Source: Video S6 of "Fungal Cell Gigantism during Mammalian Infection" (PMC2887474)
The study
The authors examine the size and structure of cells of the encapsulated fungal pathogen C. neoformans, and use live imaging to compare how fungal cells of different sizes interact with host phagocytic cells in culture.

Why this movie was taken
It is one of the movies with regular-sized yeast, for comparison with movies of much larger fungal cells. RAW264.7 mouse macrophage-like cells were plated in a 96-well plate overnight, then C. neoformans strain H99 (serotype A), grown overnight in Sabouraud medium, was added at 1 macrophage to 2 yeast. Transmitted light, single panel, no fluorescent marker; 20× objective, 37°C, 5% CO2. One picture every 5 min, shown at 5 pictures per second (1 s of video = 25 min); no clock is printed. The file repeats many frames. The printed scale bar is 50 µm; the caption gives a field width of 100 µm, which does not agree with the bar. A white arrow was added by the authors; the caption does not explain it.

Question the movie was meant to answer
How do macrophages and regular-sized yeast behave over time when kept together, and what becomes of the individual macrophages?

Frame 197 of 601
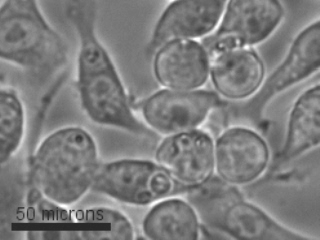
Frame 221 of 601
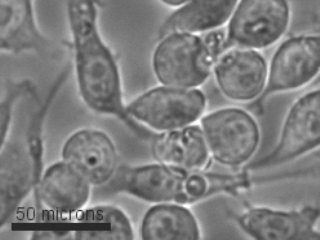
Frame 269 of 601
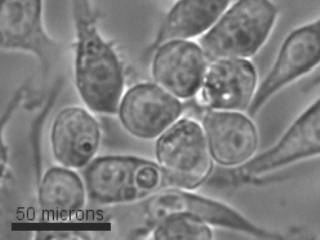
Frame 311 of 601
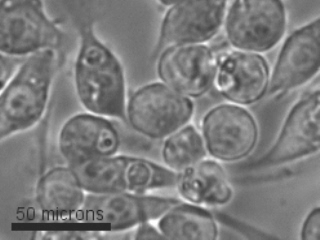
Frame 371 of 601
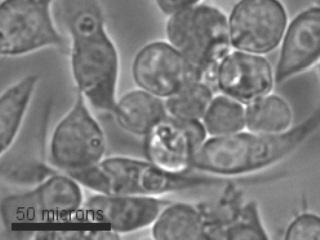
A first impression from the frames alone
Division axis runs through the cargo in both single-cargo carriers. Seen: before division each carrier holds its inclusion at one cell pole (upper right at 197-206; top at 445-519). Each then divides roughly along the line from cell centre to cargo, and the daughter on that side keeps it. Inference: the cargo may bias spindle orientation, or both cargo and spindle may follow the long axis kept from the earlier tapered shape. Either would make one-sided inheritance predictable rather than random. Only two divisions, so chance is a real alternative.

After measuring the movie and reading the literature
Two dividing macrophages split roughly toward swallowed cargo
Two of two followed macrophages with one off-centre vacuole divided roughly along the line to it, but both were already elongated that way and a third, messier cell did not fit, so nothing here shows that cargo steers division.

When a macrophage divides, a single phagosome must end up in one daughter. The first reader saw that two carriers seemed to divide along the line to their cargo, and suggested that cargo, or a shared long axis, sets the direction.

What cannot be tested comes first. Two cells without a spindle marker, beads or a good set of cargo-free elongated cells cannot separate cargo from shape. Cause is untested.

What is seen: in 2 of 2 chosen carriers the split ran roughly toward the cargo. In the teardrop cell the cargo was last at 41 degrees and the daughters separated along 50; in the spindle-shaped cell the values were 93 and about 79. With realistic position errors these offsets could be anything from 1 to about 26 or 31 degrees. The nearer daughter kept the cargo in both. Two corrections apply: the second carrier's vacuole holds at least two bodies, and the first carrier's cargo shifted about 26 degrees during rounding.

Before rounding, cargo and long axis nearly coincided in both cells, so the simplest reading is shared geometry. Published work in other cells shows division following the earlier shape. That reading is itself imperfect here: the interphase long axis missed the division axis by 28 and 22 degrees, more than cargo did, though the errors overlap. In the second cell the last visible elongation fitted better than cargo (7 degrees). Two cargo-free divisions were too few and too round to check the shape rule.

The other movies give no support. One S5 division, in a vacuole-filled cell with inclusions at both ends, was about 79 degrees from its earlier long axis and did not follow its inclusions; its cargo is ambiguous, so it weakens both readings only slightly. S7 proved to be the same pictures as S6 under another caption and interval. S8 and S9 showed no resolvable carrier division in the sampled pictures. A further search of S6 and S5 found no more usable carriers.

One-sided inheritance needs no alignment to explain it: Luo and colleagues state that a single particle or fused phagosome always goes to one daughter. The source paper's text, and the two figures opened, do not address division direction. All that remains new is an angle measured in two cells, with chance probabilities of 2-8% before correction for selection. I regard it as a weak coincidence worth little follow-up; the duplicated video is the firmer by-product.

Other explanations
1. Cargo biases spindle orientation (about 5%). For: in 2 of 2 carriers cargo is closer to the division axis than the interphase long axis is (9 vs 28, 14 vs 22). Against: errors of up to 26-31 degrees; in carrier 2 the late cell outline fits better (7); the S5 cell does not fit; no marker.
2. Mitotic rearrangement or whole-cell rotation brings the cargo toward the spindle axis (about 7%). For: carrier 1's cargo moves from 67 to 41 during rounding. Against: it passes the axis; carrier 2's cargo shows no steady drift; seen in 1 of 2.
3. Chance with selection after the event (about 8%; also part of the main explanation). For: two cells, P 0.02-0.08 before correction. Against: nothing decisive.
4. Artefact. Rejected: both cleavages are plain and both cells traceable; repeated frames were removed.

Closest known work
PMC2535564 (Luo et al. 2008; opened, passages plus two long stretches of Results and Discussion): dividing J774.16 cells with Cryptococcus or beads. Same: one particle or one giant phagosome always goes to one daughter, stated outright. Differs: the parts I read count particles per daughter and do not measure cargo angle against division axis. Left as new: only the angle, in 2 cells.
PMC12193269 (passages): HeLa and NIH3T3 divide along the prometaphase long axis. Same: shape predicts axis. Differs: no cargo.
PMC7521479 (passages): rounded HeLa cells align spindles with the former interphase axis. Differs: no cargo.
PMC2946958 (abstract only): Theileria uses host spindle to reach both daughters. Differs: free in cytoplasm, opposite outcome.
My nine searches returned no paper measuring phagosome position against division axis; this is a limited search.

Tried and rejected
- S7 as independent repeat: same pictures.
- Metaphase plate in carrier 1: none convincing, so spindle rotation could not be separated from cargo movement.
- Cargo-free S6 controls: 1 division 25 degrees from a weak long axis; 1 with aspect ratio 1.05-1.12, whose 86 degree offset is meaningless.
- S6 cell with many inclusions (309-311, axis 122): cargo scattered, and both daughters appear to hold dark bodies by 327; long axis 18 off; no single cargo angle.
- More single-vacuole carriers: late S6 right cluster, lower S6 strip and lower S5 strip searched; none with a traceable division found.
- My earlier statement that carrier 1's gap between cargo and long-axis fit exceeds the error: withdrawn after a check.

